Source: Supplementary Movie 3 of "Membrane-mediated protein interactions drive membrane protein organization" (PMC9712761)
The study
The authors use high-speed atomic force microscopy (HS-AFM) to study how unlabelled membrane proteins interact in lipid bilayers of controlled thickness. The protein is the Escherichia coli water channel Aquaporin-Z (AqpZ), W14A mutant, purified and reconstituted at very low lipid content into two-dimensional crystalline arrays. Arrays are adsorbed to mica, then vesicles of a chosen lipid are added, which spread into a bilayer around the arrays and fuse with them.

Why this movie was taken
It is the low-magnification overview of large AqpZ arrays in a C18 (DOPC) membrane, recorded about 40 min after a continuous bilayer had formed. Single panel, no cells and no fluorescence: the colour scale shows surface height, brighter being higher. The lattice-like patches are the AqpZ arrays; the darker surroundings are bilayer. The bright white spots are not identified in the paper. 1 frame/s, 1 nm/pixel; the printed clock is in seconds (001 to 170). Scale bar 50 nm.

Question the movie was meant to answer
What, if anything, happens to the outline and overall size of the arrays over time in this membrane?

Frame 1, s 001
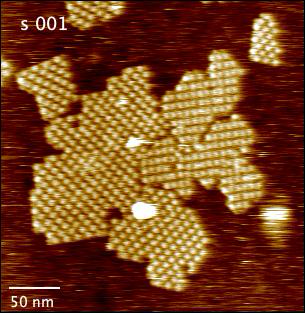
The system is a two-dimensional crystal of Aquaporin-Z exchanging, or able to exchange, protein with the fluid DOPC bilayer around it. AqpZ is a homotetramer in which each subunit carries its own water pore. Here the channels act as membrane inclusions: a tetramer at an array edge is held by contacts with its neighbours and by the lipid-mediated cost of exposing its sides to bilayer, which depends on how well its hydrophobic belt matches membrane thickness. What W14A does to these contacts is not shown here; companion recordings of this mutant in thicker C20 membranes contain non-tetrameric oligomers, so it may loosen the tetramer itself. If edge tetramers detach and rejoin, outlines should change; whether area also changes depends on the balance between the two.

About 40 min after bilayer formation, the protein is still extensively crystalline. The regular protrusions, in rows about 8 to 9 nm apart, form a mosaic whose domains have different row directions, joined along disordered seams. AqpZ reconstitutes facing both up and down [PMC12412613], so the tall protrusions probably mark tetramers of one orientation. Small internal gaps and deep notches leave many tetramers with few neighbours, and smaller arrays lie apart from the main one. Streaks in the surrounding bilayer are probably tetramers diffusing too fast to resolve, as the authors read them in a companion recording, though scan noise could look similar. One frame cannot show whether the arrays are growing, shrinking or at balance, and the tall bright features remain unidentified.

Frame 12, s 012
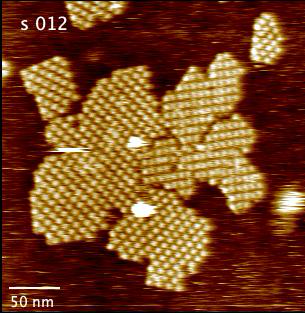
AqpZ tetramers are exchanging at the array edges while the crystalline interiors hold, so the outlines are remodelled within seconds with no obvious change in total area. Losses fall mostly where tetramers have few neighbours: the pointed corner of the upper-left array is blunted, the lower corner of the small separate island is gone, and the short strip hanging from the roof of the right-hand cove shrinks to a lone unit. The thin contact beside the upper-left array has also opened, so an enclosed gap now meets the surrounding bilayer. Elsewhere protein is gained: the stepped upper-left shoulder of the central domain fills in along its lattice rows, the lower domain's right edge bulges slightly, and the upper-right domain grows a left-hand peak while trimming its right-hand one.

The simplest explanation is that weakly held edge tetramers escape into the fluid DOPC and others dock where they touch more neighbours; tip contact might assist removal. Domain orientations and seams persist, so whole domains are not visibly rotating. Eleven seconds is too short to exclude slow net growth or loss.

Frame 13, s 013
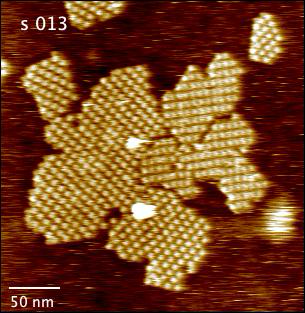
AqpZ exchange at the array edges is fast enough to change single lattice sites within one second, with loss and gain side by side and the interiors intact. The upper-left array loses its left-hand corner but gains a projection at its top. Around the right-hand cove, a protruding unit disappears from the roof while the row on the left side extends into the bilayer. The large lower-left domain adds a short strip along its lower left edge, and the arm to the right of the cove gains a small tip.

Tetramers at corners have few neighbours, so they probably unbind readily, while fluid DOPC supplies others that dock in register with existing rows. The frames do not show whether a lost tetramer is the one that reappears nearby. Gains and losses look roughly balanced, but one second cannot settle net area.

The tall body beyond the right arm shifts by about 20 nm, so it is mobile or only loosely attached; its identity remains unknown.

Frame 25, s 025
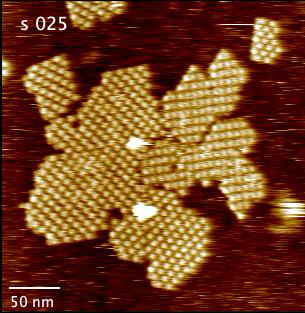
AqpZ tetramers keep exchanging at the array margins while the crystalline cores hold, and most gains and losses follow lattice rows. The clearest gains fill sites where an incoming tetramer would touch several neighbours: the central domain's stepped upper-left shoulder squares off, and the notch in the lower domain's right flank closes late in the interval, leaving a straighter edge. Losses come from exposed protein: the lobe left of the cove retreats stepwise, undoing the row extension seen at 13 s, the right arm loses its outer corner, and the small separate island shortens at its top.

Neighbour number cannot be the whole rule, because the right arm and the upper-right domain sharpen into points and a lone unit appears on the cove roof and persists for several seconds. This fits reversible, random binding with a bias toward well-coordinated sites, probably supplied by tetramers in the fluid DOPC. Overall array size shows no clear trend.

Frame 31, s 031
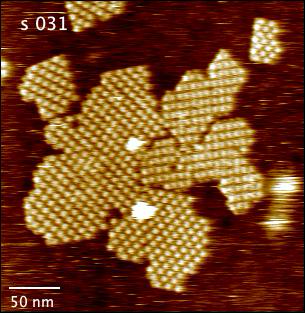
AqpZ tetramers are leaving the exposed tips and single-site positions seen at 25 s, which supports weak retention where neighbours are few. The upper-right domain loses its left-hand peak within about a second. The right arm keeps its point for three seconds, then blunts at 28 s, and the lone unit on the cove roof is gone by 29 s, leaving a straight row. These different waiting times fit random, individual escapes better than coordinated retreat.

Protein is also added: the lower domain's top row extends into the cove around 29 s and its bottom edge gains a corner, while the upper-left array regrows a left-hand corner at 30 s. That last gain makes a new projection, so smoothing is only a bias and exchange remains reversible. The cove gain follows the roof loss closely, but a direct transfer cannot be shown.

The domain cores stay in register, and overall size shows no clear trend.

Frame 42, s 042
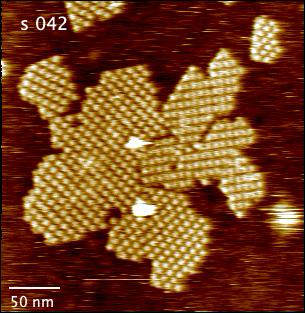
Edge exchange continues, and AqpZ tetramers are re-forming some of the exposed projections they had just lost, which supports reversible binding over steady smoothing. The upper-right domain rebuilds its left-hand peak while its flanks narrow. The right arm loses part of its blunt end and gains a pointed tip by 37 s, which survives to 42 s. A lone unit again sits on the cove roof by 40 s and is still there at 42 s, so even a poorly coordinated tetramer can stay bound for seconds.

Losses also strike broader edges: the lobe below the upper-left array gives up its outer column within about two seconds, the lower domain's narrow foot loses its left margin, and the upper-left array's lower-left corner rounds off. Breaking one row probably exposes its neighbours, making further escapes easier.

Losses may slightly outnumber gains here, but domain cores and seams persist and overall size shows no clear trend.

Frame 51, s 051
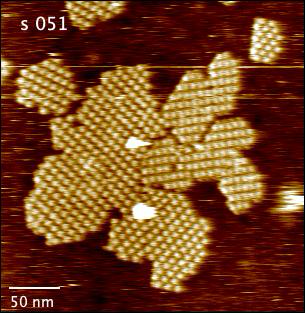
AqpZ tetramers keep visiting and leaving the same exposed edge sites, so this boundary is a reversible, fluctuating one rather than a front that steadily advances or retreats. The lone unit on the cove roof stays until 45 s, is gone by 46 s and is replaced at 48 s. At 49 s it has become part of a short row reaching the arm, but that whole row is lost by 50 s, so even an arrival with neighbours can leave within a second. The right arm holds its point through 47 s, then loses it by 48 s and stays blunt. Both peaks of the upper-right domain are also trimmed.

Protein is gained elsewhere: the upper-left array extends its left side and lower-left corner and adds a little protein facing the channel beside the central domain, but loses protein from its underside. Between the two lower domains, the bridging protein is lost and a small enclosed gap opens to the bilayer, probably because those sites had few stabilising contacts.

Binding from a fluid pool of tetramers remains the likely explanation, although that pool is not resolved. Domain cores and seams persist, with no clear change in overall size.

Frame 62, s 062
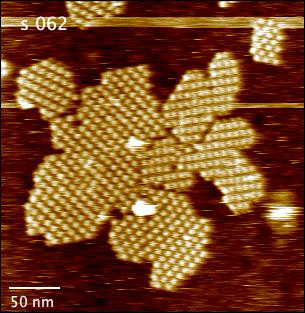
AqpZ exchange now opens one junction between domains while filling other edge sites, so local outlines change more than overall size. Where the central domain meets the right arm, protein along the cove roof is lost by 53 s and the resulting notch persists through 62 s. Tetramers ending at a seam lack in-register neighbours, which probably makes them easier to lose. A faint, isolated feature sits in the cove at 53 s and is gone by 55 s. It may be protein briefly caught outside the lattice, but its origin cannot be traced.

Between 60 and 62 s, the arm's inner step fills in, leaving a straighter diagonal edge, as expected if arriving tetramers are retained where they touch several neighbours. The lower domain loses its left-hand spur and the outer corner of its foot, while the central domain's upper-left shoulder gains protein.

The mobile tall body again shifts by tens of nanometres without visibly joining the arm. Domain cores and seams remain, with no clear net growth or loss.

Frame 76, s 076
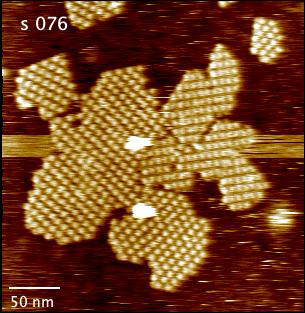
AqpZ tetramers also leave edge sites that had looked well supported, so the smooth facets are as temporary as the projections. The diagonal inner edge of the right arm, filled at about 61 s, holds through 73 s, but by 74 s a block of it is gone and the step has reopened. The earlier suggestion that neighbours retain these arrivals therefore holds for only about twelve seconds. The arm's lower tip grows to a point by 64 s, keeps it through 72 s and is blunt at 73 s, a second before the inner block goes. Its outer corner comes and goes independently. The two losses may be linked, because losing one row exposes the next, though tip contact could contribute.

Protein is added meanwhile at the upper-right domain's right peak, which sharpens, and at the upper-left array's top right corner, while that array's upper left edge straightens. The gap between the two lower domains opens wider, and between 75 and 76 s a notch opens in the central domain's upper right flank. The crystalline cores persist and overall size shows no clear trend, consistent with near-balanced exchange with the bilayer.

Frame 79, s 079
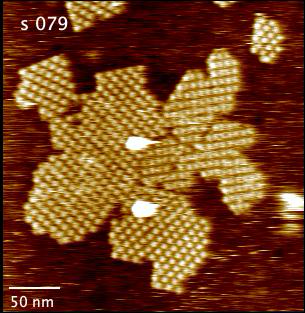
AqpZ tetramers are again regaining sites they had just lost, and the upper-right domain now shows how short a stay can be. Its right-hand peak is present at 76 s, gone at 77 s, back at 78 s and gone again at 79 s, so some tip positions turn over within about a second. The right arm behaves differently: its tip, blunt at 76 s, regrows to a point by 77 s and keeps it through 79 s, while a lone unit on its outer flank is lost by 78 s. Different lifetimes at similarly exposed sites fit random, individual escapes and captures.

Along the central domain, the upper-left shoulder squares off by 78 s. The notch in its upper right flank is erased mainly because the protein projecting below it leaves, so an edge can straighten by loss as well as by filling. The lower domain's foot gains a corner. The crystalline cores stay intact, with no evident net change in size.

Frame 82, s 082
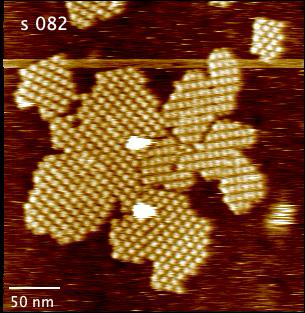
AqpZ exchange stays confined mostly to exposed margins, and gain and loss still occur together. The downward point of the array at the top edge is present at 80 s and blunted by 81 s. The small separate island, which lost its peak earlier in the interval, fills its upper right corner by 82 s and becomes squarer. The central domain keeps its upper right corner through 81 s; at 82 s a brief height offset crosses that corner, so its apparent absence there cannot be judged. The right arm holds its point throughout, so exposure alone does not set a tetramer's lifetime.

A dark, single-site gap lies in the small domain near the central seams. It is not a new loss, because the same site is already low at 1 s and stays low through 82 s. It is probably a vacancy where lattice mismatch weakens packing, and its persistence beside edges that turn over within seconds suggests that a site without open access to the bilayer is hard to refill. The tall body shifts nearer the arm and becomes streaked, as if moving between scan lines, but does not visibly join. Overall size shows no clear change.

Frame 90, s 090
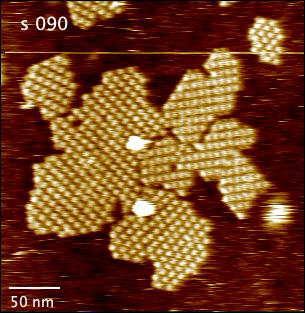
AqpZ loss now runs ahead of gain along the left-hand margins, and it comes in bursts of several neighbouring tetramers. The upper-left array keeps its stepped left edge through 87 s, loses the upper corner by 89 s and the lower lobe by 90 s, leaving a rounded flank. A streaky remnant where the lobe stood may be protein moving between scan lines. Also between 87 and 89 s, the thin contact joining this array to the central domain breaks, and that domain's squared shoulder becomes stepped. The lower-left domain has lost its bottom protrusion by 87 s. One departure probably strips neighbours of contacts, though tip contact could contribute.

Gains continue elsewhere: between 89 and 90 s, the right arm grows pointed outer and lower corners along its rows. The small island exchanges its upper right corner for a lower one. The single-site gap near the central seams remains at 90 s, supporting a real vacancy. Domain cores hold, and these losses are too local and brief to show sustained shrinkage.

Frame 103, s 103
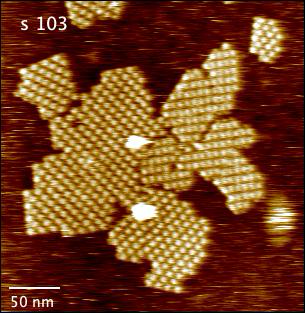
AqpZ tetramers now rebuild the left-hand margins that were losing protein at 90 s, so that burst was a fluctuation rather than the start of shrinkage. The lower-left domain fills its rounded corner into a square one by 97 s. The upper-left array's lower lobe is back by 92 s, missing at 97 s, present again by 99 s and gone at 103 s, when new corners project from its left edge. Its broken contact with the central domain re-forms by 94 s and stays, enclosing a small gap; tetramers there probably last longer because protein on both sides supports them.

The right arm drops its lower point by 92 s and its outer one by 94 s, leaving a rounded end, but at 102 s its reopened inner step fills again. Late in the interval, the lower domain sheds its left corner although its foot has widened, and the upper-right domain gains a peak.

A tall, unidentified body appears on the lower-left domain's bottom edge at 94 s. It stays through 102 s and is absent at 103 s, so it is only loosely bound. Cores hold and overall size shows no clear trend, as expected for near-balanced exchange with the bilayer.

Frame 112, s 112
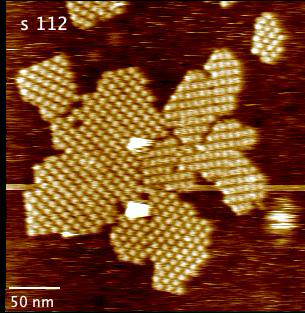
AqpZ exchange again replaces exposed protein at one margin with protein at another, keeping the arrays near balance. Two projections noted at 103 s are gone by 105 s: the upper-right domain's peak, leaving a rounded top, and the left corner of the lower domain's foot, which narrows. Gains come later. By 109 s the central domain's upper right flank has straightened toward the upper-right domain, and by 111 s the right arm's lower rows have extended into the cove. Both are sites where neighbouring rows can support arriving tetramers.

A dimmer unit appears on the arm's outer flank by 109 s and is still there at 112 s, probably a tetramer loosely held or moving during the scan. Between 107 and 109 s the small island swaps its broad top for a peak.

The tall body over the lower domain shifts by several nanometres while the lattice beneath stays ordered, so it is probably not built into the crystal. There is still no clear net growth or loss.

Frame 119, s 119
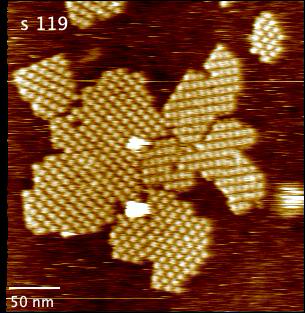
AqpZ tetramers add to several stepped margins while leaving exposed corners, so outlines turn over without clear net growth. The upper-right domain stays blunt through 116 s, but its peak is back by 117 s and remains at 119 s. The upper-left array's lower lobe has filled outward by 117 s, and the central domain's upper-left shoulder has gained protein along its rows by 119 s. The last two gains occupy re-entrant steps, where an arriving tetramer can touch several neighbours. In contrast, the lower-left domain's bottom outer corner has been lost by 117 s.

The dim unit on the right arm's outer flank persists from 109 s to 119 s, so it is not a brief visitor. It may be a tetramer in a poorly ordered position, one facing the other way, or an incomplete oligomer; height alone cannot separate these. The single-site gap near the central seams also remains. The tall body moves about 20 nm between 118 and 119 s without visibly disturbing the arm, further evidence that it is separate from the crystal.

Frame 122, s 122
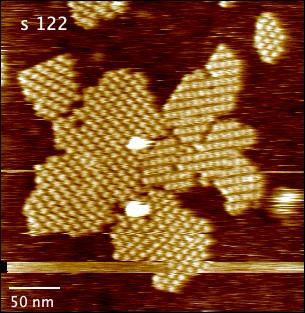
AqpZ tetramers reshape the lower-left domain's outer margin within two frames, filling some sites while leaving others. By 121 s the step on its left flank has filled into a slope, a site where an arriving tetramer can touch neighbours on two sides, and the bottom outer corner, lost by 117 s, has regrown. By 122 s the upper corner of that same flank is gone but the regrown one remains, so gain and loss again occur only tens of nanometres apart. Also at 122 s, protein bridges the seam notch between the small central domain and the right arm, closing off a small gap that had opened into the cove.

The tall body on the lower-left domain's bottom edge is present through 121 s and gone at 122 s, leaving ordered lattice in its place. It was therefore probably resting on the array. The upper-right domain fills much of the notch beside its peak by 122 s, while the dim unit on the right arm's outer flank, present since 109 s, is no longer distinguishable.

The small island's pinched shape at 121 s is probably scan disturbance, since it is whole again a second later. The band across the lower domain's foot at 122 s prevents judging its outline there. Otherwise, overall size shows no clear trend.

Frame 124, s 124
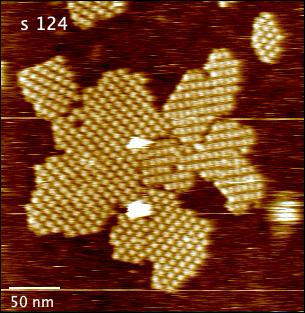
AqpZ loss outruns gain over these two seconds, and it falls mainly on exposed corners. The upper-right domain loses its peak by 123 s and stays flat-topped at 124 s, so the tip seen since 117 s lasted only about six seconds. Where the right arm meets the small central domain, the bridge that arrived at 122 s is partly gone at 123 s and absent at 124 s, so the seam gap opens into the cove again. Tetramers there meet a mismatched lattice, which probably explains a stay of only one or two seconds. The upper-left array's top right corner is trimmed, and the lower-left domain's regrown bottom corner is rounded off by 124 s.

The dim unit on the right arm's outer flank is visible again at 123 and 124 s, so its apparent absence at 122 s was probably poor contrast rather than release. The lower domain's foot and right edge match those at 121 s, so their ragged look at 122 s was scan disturbance. The vacancy near the central seams persists. These losses resemble earlier bursts that were later refilled, so they do not yet show net shrinkage.

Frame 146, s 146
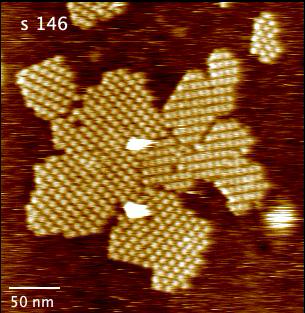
AqpZ tetramers refill part of what was lost by 124 s, so that burst was another fluctuation and not shrinkage. The seam gap between the small central domain and the right arm stays open to the cove through 141 s, but protein bridges it at 142 s and holds at 146 s. This gap had been open since about 53 s apart from the brief bridge at 122 s, so a mismatched junction can recapture tetramers, but slowly. The arm's upper outer flank also fills and squares off by 143 s, the lower domain squares its foot's outer corner, and the upper-left array has regained its top right corner by 146 s.

Exposed sites still turn over: the right arm's outer point is present at 135 and 141 s, absent at 142 s and back at 146 s. Losses cut into the upper-right domain, deepening the notch beside its blunt lobe, the small island's right flank, and the lower domain's right edge, which is straight at 124 s and stepped at 146 s. The arm's dim unit and the central vacancy persist, so some irregular sites last far longer than ordinary corners. Cores hold, with no clear trend in overall size.

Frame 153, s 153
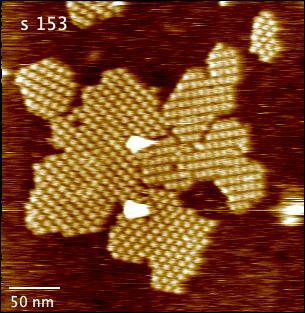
AqpZ tetramers reshape several exposed corners while the cores hold, so exchange still moves the outline without a clear change in size. The right arm's lower end is blunt through 148 s, grows to a point by 149 s and keeps it through 152 s, then loses it at 153 s, when its outer flank is also smoother. A dim unit beside this end remains through 148 s and is gone by 151 s, so even poorly ordered protein is eventually released or incorporated.

The central domain's upper right corner thins to a lone, weakly attached unit that survives through 152 s. At 153 s that unit is gone and a small projection stands farther down the same flank; the timing would fit movement along the edge, but a direct transfer cannot be shown. The upper-right domain regains its peak by 149 s. The lower domain's foot loses its outer corner early, whereas its shoulder extends into the bilayer only at 153 s.

The recaptured seam bridge and the central vacancy both persist, supporting slower turnover at some internal or junction sites than at free corners.

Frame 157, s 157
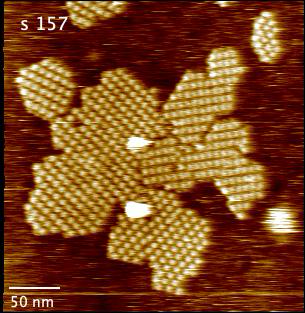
AqpZ tetramers again turn over quickly at exposed ends. The right arm, blunt at 153 s, has regained its point by 154 s along its lattice rows and keeps it through 157 s. Over the same second, the upper-right domain loses its peak and becomes flat-topped, and the lower domain's newly extended shoulder is gone, so that extension lasted only about a second. The upper-right domain then shows a small projection on its right flank, clear at 157 s, while the small island loses its lower left corner.

The small gap beside the central domain's contact with the upper-left array is clear through 156 s and looks fainter at 157 s, when scan streaks cross it. It stays well below the height of the lattice, so capture of a tetramer there is not supported. The central vacancy also remains. These two enclosed gaps outlast many exposed corners, as expected if protein from the bilayer cannot easily reach them. The tall body drifts toward the arm without joining it. Cores hold, and overall size shows no clear trend.

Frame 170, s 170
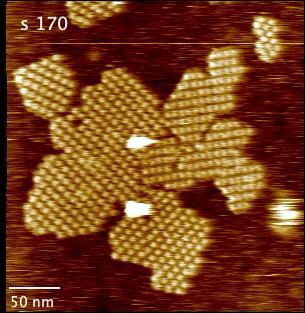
AqpZ tetramers end the recording as they began it, trading places at the margins while the crystal cores hold. The right arm keeps its point through 165 s, then loses it by 166 s and stays blunt. On the lobe above, the protein projecting into the notch is gone by 160 s, and the central domain loses the projection on its upper right flank, which straightens. The small island loses flank protein and is pinched at both 168 and 170 s, so real loss is likely this time. Meanwhile, the upper-left array regrows its top right corner and the lower domain's foot widens.

A small tall body sits on the arm's outer flank from 158 to 162 s and is gone at 163 s with the lattice beneath it intact, so it probably rested on the crystal. The small gap beside the contact with the upper-left array and the central vacancy both remain.

Over 170 s the outlines changed continually, but the main array's area in the last ten seconds is within about 1% of that in the first ten. This fits near-balanced exchange with tetramers in the DOPC bilayer, although single free tetramers were never resolved and slower growth or shrinkage remains possible.

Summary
AqpZ tetramers, held in crystalline arrays by their neighbours and the surrounding DOPC, exchange rapidly at the margins while the domain cores stay ordered. Within 1 s (12 to 13 s), single lattice sites were lost and gained side by side. Exposed corners turned over fastest: the upper-right domain's peak came and went between 76 and 79 s, and the right arm repeatedly sharpened and blunted. Losses sometimes came in bursts, as along the left margins at 87 to 90 s and at several corners at 122 to 124 s, but the area was later recovered. Re-entrant steps often filled, probably because arriving tetramers touch more neighbours there, although the right arm's step filled at 61 s, reopened at 74 s and refilled at 102 s. A mismatched seam facing the cove opened at 53 s, was bridged for a second or two at 122 s, and closed again only at 142 s. Domain orientations and main seams persisted to 170 s. The simplest explanation is reversible release into, and capture from, tetramers diffusing in the bilayer. Streaks in the bilayer are probably those tetramers, as the authors read them in a companion recording, but none was resolved singly here, and tip contact may add to the losses.

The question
The outlines change continually, but the overall size of the arrays does not. The movie answers the first part clearly: 12 and 13 s show site-by-site turnover, and 1, 42, 82, 122 and 170 s show different edges around the same domains. For the second part, the main array covers about 36,600 nm² in the first ten seconds and 36,400 nm² in the last ten, a difference of less than 1%. Over nearly the whole movie about 2,200 nm² is gained and 2,300 nm² lost, roughly 6% each way, so turnover far exceeds net change. Area dips by a little under 2% around 90 to 95 s and again from 123 to 138 s, and recovers by about 115 and 150 s. This is local growth and contraction in near balance. Some arrays are cropped, and slow drift could escape 170 s. This membrane alone cannot show how thickness sets the balance.

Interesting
1. The small separate island shrinks by about 10% in the first 25 s (roughly 1,550 to 1,400 nm²), then fluctuates between about 1,360 and 1,510 nm² and is pinched at 168 and 170 s. Small arrays may fluctuate more because more of their tetramers lie at edges. I have low confidence from one island; tracking tetramer counts in many islands of different sizes would test it.

2. Misaligned domains keep their orientations and seams although edges turn over within seconds. A single-site vacancy near the central seams is present from the first frame to the last, and a dim unit stays on the right arm's flank from 109 to 148 s. Enclosed sites may refill slowly because diffusing tetramers cannot reach them, and the dim unit may be a misplaced, oppositely facing or incomplete oligomer. The persistence is fairly certain, its causes are not. Higher magnification and site-lifetime measurements would help.

3. Tall bodies behave differently: one stays near a central seam for 170 s, another shifts by several nanometres at about 104 s, one sits on the lower-left domain's bottom edge from 94 to 121 s apart from one frame and leaves ordered lattice behind, and one moves by up to about 20 nm per second beside the right arm. The first may be trapped at a defect, but their identity is unknown and tip dragging is possible. Varying imaging force and mapping many such bodies against seams would test this.

